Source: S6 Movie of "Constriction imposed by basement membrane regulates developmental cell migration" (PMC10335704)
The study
Border cells are a small group of follicle cells that leave the epithelium and move as a cluster between the nurse cells towards the oocyte. Nurse cells are enclosed by follicle cells, which are in turn enclosed by a basement membrane. The authors alter the stiffness of this membrane and examine border cell migration by live imaging.

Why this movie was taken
To follow single cells within the cluster. Top panel: control (tslGFP; mirrGal4). Bottom panel: tslGFP; mirr>EHBP1mCh, in which EHBP1mCh is overexpressed in central follicle cells, an approach previously reported to raise collagen IV fibril deposition and membrane stiffness. GFP driven by a torso-like enhancer, from a GFP-PH construct, labels border cells and is shown in grey; the mCherry is not shown. The magenta asterisk marks the one cell tracked by hand in each cluster. Confocal live imaging; six frames, clock 00:00 to 00:20 h. Tracking was done in the late phase of migration. Scale bars 10 µm. The direction of the oocyte is not labelled.

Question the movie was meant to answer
Does the marked cell change position within its cluster over time, and does this differ between the two genotypes?

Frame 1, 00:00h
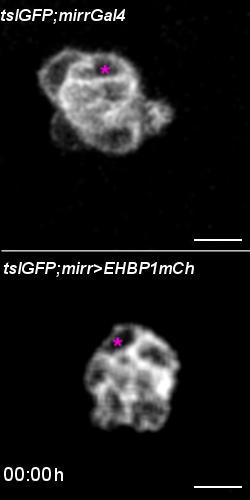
Border cells cross the egg chamber as a cohesive team, and this movie asks whether individual members change places during the late phase of that journey. In other work, about four to eight motile border cells carry two non-motile polar cells at their centre. E-cadherin holds them together and gives them grip on the nurse cells, while oocyte-derived ligands for PVR and EGFR bias Rac-driven protrusion at the front; late clusters often shuffle or tumble. The nurse cells and basement membrane are unlabelled here, so the dark surroundings are crowded tissue, not empty space. EHBP1 is overexpressed in the central follicle cells, so any effect on the cluster would probably be indirect, with the stiffer membrane changing how follicle and nurse cells confine it.

At this moment both clusters are cohesive groups, with GFP-PH outlining the border cells' membranes around darker interiors. The control cluster is elongated, about 28 by 19 µm, and extends a blunt lobe on a narrower neck, plausibly a protrusion, though without the oocyte's direction I cannot call it the front. Two dimmer cells on its opposite flank probably lie partly out of the optical plane. The EHBP1 cluster is more compact, about 23 by 19 µm, without a comparable extension. Both marked cells lie at the cluster's periphery, so each can be followed relative to its neighbours; one time point says nothing yet about movement.

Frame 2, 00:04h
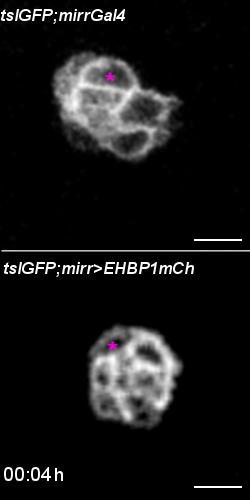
The control cluster reshapes without coming apart: over four minutes the narrow-necked lobe gives way to a broad cell with a clear, dark interior and a ragged outer edge bearing short projections. The cell body has probably moved up into its own protrusion, as actomyosin contraction would pull it, but the cluster could also have rolled and brought this cell into the optical plane. The cells on the opposite side now sit closer in, and that edge has shifted about 3 µm toward the lobe side, which fits either a small advance or compaction.

The marked control cell stays peripheral, now a smooth dome joined to the inner cells along a straight, GFP-PH-rich contact. It moved about 2 µm, roughly as much as the cluster, so it has not clearly changed place.

The EHBP1 cluster rounds up as a notch between two peripheral cells closes. Its marked cell shifts only about 1 µm along the rim, too little to call rotation, so the genotypes cannot yet be separated.

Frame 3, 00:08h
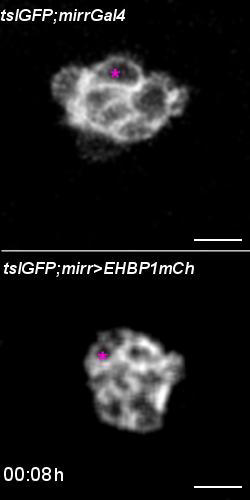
The control cluster begins to turn, but its marked cell does not yet turn with it. The dim cell beneath the group moves roughly 20° along the rim, and the cells at both ends move about 10° in the same sense. The marked cell moves just over 1 µm, holds its place relative to the cluster's centre, and its inner contact does not tilt with the others. The flanking cells therefore probably slip a little past it, through remodelled adhesions, though tilting through the optical plane could look similar and no exchange is clear. The group also lengthens by about 2 µm as one end cell rounds out into a lobe. The opposite cell, which had the ragged edge, now carries a small outgrowth with GFP-PH-rich membrane at its base. Between them the lower in-focus cell flattens by about 3 µm against the inner cells, probably through actomyosin tension or squeezing by nurse cells.

In the EHBP1 cluster, the marked cell moves about 3 µm along the rim, while the cluster's centre barely shifts. The neighbouring upper cell moves the same way, suggesting partial rotation rather than one cell slipping past others. A blunt protrusion also enlarges on the opposite flank. One interval cannot establish a genotype difference.

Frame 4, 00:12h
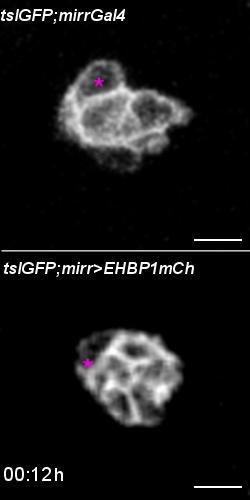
The control cluster now moves its marked cell relative to its neighbours. The cell shifts nearly 4 µm along the rim, while the cluster's centre moves nearly 3 µm toward the lower cells, mostly across the marked cell's path. It changes from a dome to a rounded lobe, and its GFP-PH-rich contact with the inner cells tilts about 20° in the direction of travel. A cleft opens between it and the darker end cell, while the lobe on the other side flattens. The lower peripheral cells shift the opposite way, as expected if the group turns, but that end cell turns only a few degrees. Partial rotation combined with sliding therefore fits better than rigid rolling, probably driven by uneven traction on nurse cells while adhesion holds the group together.

In the EHBP1 cluster, the marked cell travels another 3.5 µm or so along the rim, and its upper neighbour follows, which strengthens the case for partial rotation. The blunt protrusion on the opposite flank retracts. Both marked cells remain peripheral and move similar distances, so this interval does not separate the genotypes.

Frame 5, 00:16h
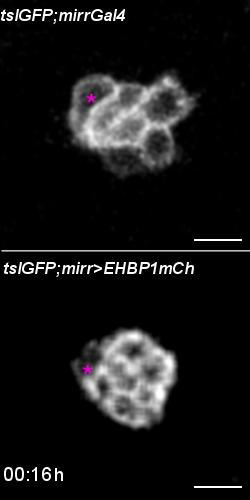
The control cluster keeps turning, and its cells now rearrange as well. The marked cell travels almost another 4 µm along the rim, its GFP-PH-rich inner contact tilting further the same way. The end cell that barely turned before now shifts in the same rotational sense on the opposite side, which strengthens the case for partial rotation. A cell profile also fills the cleft between these two, while the lower peripheral cell rounds out from a small lobe. The marked cell therefore gains an apparent neighbour, through intercalation or a cell rolling into the optical plane. The end cell's short, membrane-rich projections suggest that uneven traction on nurse cells contributes to the turning.

The EHBP1 cluster stays compact and keeps turning more gently. Its asterisk advances little more than 1 µm, but the marked cell's dark body moves about 2 µm because the previous mark sat at the leading edge of the cell. The cells beside and below it continue in the same rotational sense while the cluster's centre shifts only about 0.5 µm, so the turning has slowed rather than stopped. The straight contact between its two lower cells drops out of view, probably from tilting or a change in plane. The control cell moves more this time, but earlier intervals were similar, so a stiffness effect remains unproven.

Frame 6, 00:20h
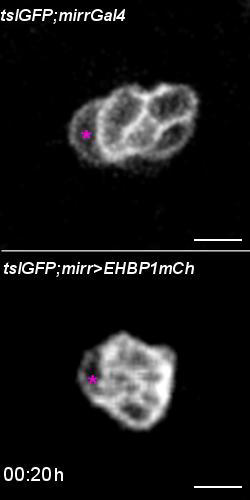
The marked control cell turns fastest in this interval. It travels 6 to 7.5 µm along the rim, and its inner contact swings from oblique to nearly upright, while the cluster's centre moves about 2 µm toward the far end cell. The lower peripheral cell on the opposite side moves over 3 µm in the same rotational sense. The far end cell turns less than 10° and loses its projections as it rounds up, so rotation with sliding still fits best, probably from uneven traction with cadherin contacts remodelled but kept. The dim lower cell shrinks to a thin sliver and the upper profile broadens, so the recently gained neighbour may partly reflect rolling through the optical plane.

In the EHBP1 cluster, the marked cell moves about 2.5 µm along the rim as the whole group continues a modest turn, and a blunt corner forms on the opposite flank. Both marked cells stay peripheral, but the control cell's path is now clearly longer. That fits stiffer surroundings limiting rearrangement, but one cluster per genotype cannot establish it.

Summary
Border cells migrate as an adherent group, gripping the nurse cells while adjusting contacts with one another, so members can change places without the cluster breaking up. Both clusters stay cohesive throughout. In the control, a narrow lobe becomes a broad end cell with short projections by 00:04. The flanking cells begin to turn by 00:08 while the marked cell keeps its place; it then overtakes them around the rim. A neighbouring profile fills the cleft beside it by 00:16, and its GFP-PH-rich inner contact is nearly upright by 00:20. The marked cell turns roughly twice as far as the cluster as a whole, so partial rotation with sliding fits better than rigid rolling, probably driven by uneven traction against nurse cells. In other work, border cells both rotate as a group and slide along the polar cells to exchange neighbours (PMC5382290).

In the EHBP1 cluster, the marked cell moves along the rim mainly between 00:04 and 00:12, then more slowly, with its neighbours turning in the same sense. The cluster stays compact, with only brief blunt protrusions. Stiffness and nurse-cell behaviour are not visible, so their role is inferred.

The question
Partly. Both marked cells change position while remaining peripheral. Measured around each cluster's approximate centre, the control cell turns about 100° and the EHBP1 cell about 65°, with summed paths of roughly 18 and 11 µm. Matching whole-cluster images between frames gives about 55° and 35°, so both groups rotate and both marked cells also move ahead of the average, the control cell more. The control cell therefore moves more overall, but the difference appears late: at 00:12 the EHBP1 cell had turned at least as far. It depends mostly on 00:16 and 00:20. In the study's companion movie, a marked control cell also turns about 100° over six frames, but one in a laminin-depleted chamber only about 25°, so a simple rule that stiffer means less turning is not supported; intervals there are not shown. One hand-tracked cell per genotype, viewed in one plane, cannot establish an effect.

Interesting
1. The control cluster's centre shifts roughly 8 to 9 µm, broadly toward the side of the end cell with projections, whereas the EHBP1 cluster shifts about 1 µm or less. The end cell may lead while followers rotate behind it. Confidence is low, because drift and oocyte direction are unknown. Imaging with nurse-cell landmarks, and photoactivatable Rac in single cells, would test this.

2. The control end cell loses its projections by 00:20, as the marked cell makes its largest shift. Losing an anchor could free the cluster to turn, but turning had begun while the projections were present, and the end cell may simply have left focus. Confidence is low. Volumetric imaging of F-actin and all cell positions would show which comes first.

3. The control cluster is elongated throughout and lobed until 00:16, though smooth by 00:20; the EHBP1 outline is rounder. Greater confinement could suppress protrusion and sliding. The shape difference is clear here, its cause uncertain. Many clusters should be compared, with local collagenase softening and measurements of membrane stiffness and nurse-cell tension.

